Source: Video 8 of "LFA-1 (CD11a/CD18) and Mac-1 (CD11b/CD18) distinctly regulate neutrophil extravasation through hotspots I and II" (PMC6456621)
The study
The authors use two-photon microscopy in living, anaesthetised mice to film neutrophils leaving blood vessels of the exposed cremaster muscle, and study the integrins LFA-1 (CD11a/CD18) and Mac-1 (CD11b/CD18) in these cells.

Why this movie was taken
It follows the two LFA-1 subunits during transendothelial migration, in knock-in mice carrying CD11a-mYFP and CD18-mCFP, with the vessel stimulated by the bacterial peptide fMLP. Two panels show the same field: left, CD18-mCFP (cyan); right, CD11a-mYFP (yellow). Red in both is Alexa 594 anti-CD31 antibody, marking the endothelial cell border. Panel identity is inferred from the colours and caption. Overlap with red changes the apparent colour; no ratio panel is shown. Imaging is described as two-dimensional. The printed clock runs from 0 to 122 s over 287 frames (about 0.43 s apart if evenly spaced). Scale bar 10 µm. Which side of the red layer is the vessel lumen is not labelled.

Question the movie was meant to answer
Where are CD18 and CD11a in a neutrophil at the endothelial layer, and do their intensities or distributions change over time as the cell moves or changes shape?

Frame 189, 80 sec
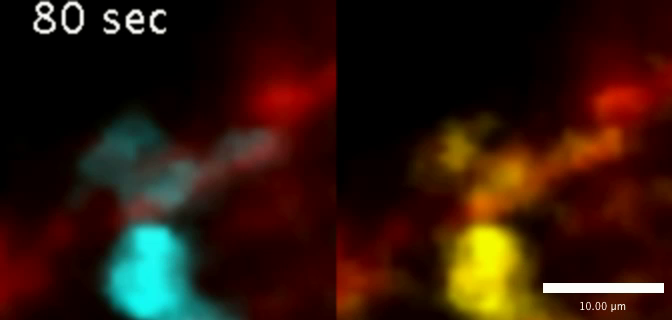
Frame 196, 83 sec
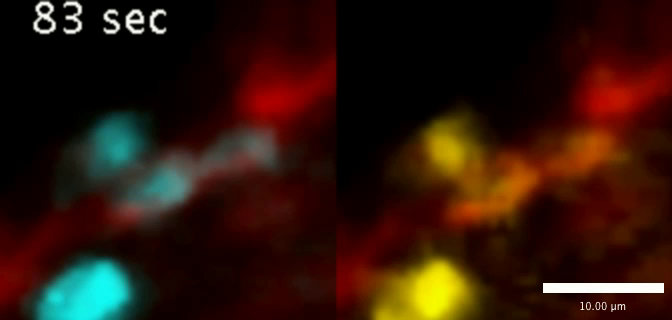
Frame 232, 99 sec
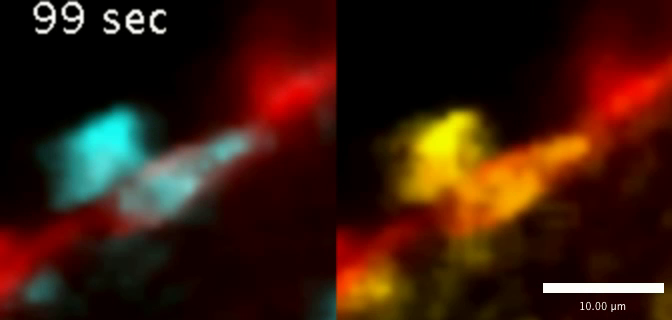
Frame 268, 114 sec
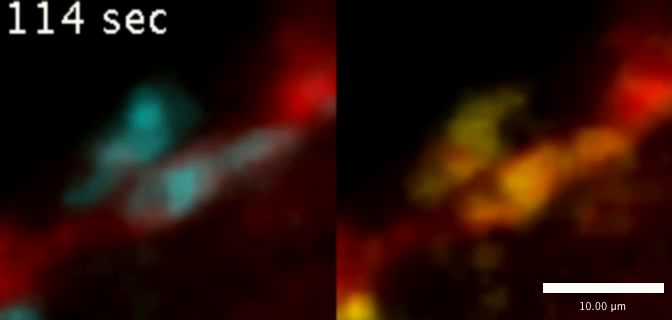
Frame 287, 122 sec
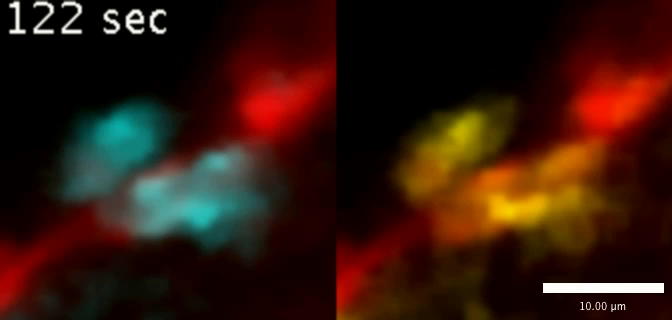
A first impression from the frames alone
The outer body has persistently less CD11a relative to CD18. Frames show: both subunits are present, but by the earlier note measurements CD11a relative to CD18 is some 10-25% lower than in the lobe or in passing cells of similar brightness. The difference lasts through growth, reshaping and fading. Established: CD18 also pairs with CD11b, so excess CD18 could be Mac-1, which fMLP mobilises from granules. Inference: the β2 pool may shift toward Mac-1 on the tissue side, or this may be a different cell with less LFA-1. CD31 overlap in the lobe and display scaling can bias the ratio.

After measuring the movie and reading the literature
Apparent CD11a deficit outside vessel is mostly background
One white blood cell part outside a blood vessel looks slightly poorer in one integrin subunit than parts inside, but most of that small difference is extra background light on the vessel side, and the movie cannot show an integrin swap.

The tests that would settle this claim, raw unmixed data without the red dye and one cell followed across the wall, cannot be run here. What follows rests on one outer body in one movie, with passing cells pooled.

The body does look a little poorer in CD11a-YFP relative to CD18-CFP, but less than stated. At CFP 90-120 YFP/CFP is 0.914 in the body, 0.975 in the lobe and 0.999 in luminal cells; at 150-180 it is 0.885, 0.862 and 0.933. Larger gaps occur only in dim pixels. Body/lobe lies below 1 in 73% of 91 frames.

An additive signal is enough to make the gap against the lobe. Pixels without CFP on the vessel side hold 6-12 units of YFP, rising with CD31 red; the tissue side holds about 1; the lobe's excess over the body is 2-8 units. Of four corrections, three put the body above the lobe and one gives 0.977 with an interval including 1. Against luminal cells the answer is less clean: ring subtraction leaves the body 2.6% lower, regional subtraction 1.5-6% lower, but the slope that needs no background value puts it higher, 0.870 vs 0.840.

Of three further movies, the one with the same reporter, Video 10, repeats the raw gap; it falls to 5% with ring subtraction and to 1% offset-free. The two CD11b movies show no consistent change. Some regional values (Video 9, 0.511 vs 0.492; dim pixels of Video 11, 0.989 vs 0.880) lean toward more CD11b outside than in the lumen, as a Mac-1 shift would predict, but the offset-free slopes point the other way, and the authors report CD11b-YFP significantly decreased outside while CD11a-YFP stays uniformly high. The Mac-1 reading is thus unsupported, though not disproved.

There is a further obstacle: the two proteins are a FRET pair, and the authors read CFP/YFP as LFA-1 affinity. A lower YFP/CFP may mean less transfer and not fewer CD11a chains. Fig. 4a maps the ratio for this very field, with body and lobe both patchy; Fig. 4e shows CD18 above CD11a on both sides.

Lower CD11a and higher CD11b after full migration is known for human sputum neutrophils (PMC3726453), at another site and over another time.

My judgement: a small raw difference, mostly unequal background (about 75%). A residue of a few percent against luminal cells is possible (about 10%), and its cause is untested.

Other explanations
1. Real residual from FRET/activation state (about 12%). FOR: CFP/YFP is a FRET pair that the authors read as LFA-1 affinity; 2.6% (Video 8) and 5% (Video 10) remain against luminal cells with ring subtraction. AGAINST: both disappear or reverse in the offset-free slope.
2. Beta2 pool shifts to Mac-1 outside (about 5%). FOR: with regional subtraction CD11b/CFP is slightly higher outside than in the lumen in Video 9 (0.511 vs 0.492) and in dim pixels of Video 11 (0.989 vs 0.880), while CD11a is lower in Videos 8 and 10; this is the pattern a shift would give. Sputum neutrophils have less CD11a and more CD11b. AGAINST: ring subtraction leaves 1-2%, offset-free slopes give the opposite sign in both CD11b movies; CD11b is lower outside than at the wall in Video 9; authors report CD11b-YFP decreased outside. FRET confounds both.
3. A different cell with less LFA-1 (about 5%). FOR: luminal windows vary by several percent; identity is not resolvable in 2D. AGAINST: the body is at the edge of, not outside, that spread.
4. Depth or colour-dependent absorption (about 3%): untested, no depth-matched data.

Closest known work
PMC6456621 (source, opened): same cell and same ratio; reads CFP/YFP as LFA-1 affinity and reports CD11b, not CD11a, falling outside.
PMC3726453 (opened by passages), the nearest other paper: human sputum neutrophils have lower CD11a and higher CD11b than blood neutrophils. Same direction as the reader's idea; differs in being surface flow cytometry of airway cells after full migration. Left as new: only that such a change might appear at the wall within about 40 s, which these data do not establish.
PMC10431918 (opening only, not opened): CD31 and uropod detachment, not subunit ratios.
PMC8630586 (opening only, not opened): CD11d/CD18, another CD18 partner.

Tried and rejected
Panel misregistration, saturation and repeated frames do not make the raw gap. The red display layer is not in the values used; the cause is signal in the YFP channel itself.
Results that went against my reading: regional subtraction leaves the body 1.5-6% below luminal cells; ring subtraction 2.6%, and 5% in Video 10; part of the CD11b data leans toward a Mac-1 rise relative to luminal cells; within the body the ratio is lowest where red is lowest, 0.836, which fits bleed but also a real gradient.
Inconclusive: matching on red (50-70: body 0.933, lobe 0.887, luminal 0.974; 70-90: 0.912, 0.959, 0.962). Total-least-squares slopes body 0.943, lobe 0.898, luminal 0.886-0.916, wide spread. My first report said Video 9 and 11 simply contradict a Mac-1 shift; that was too strong.

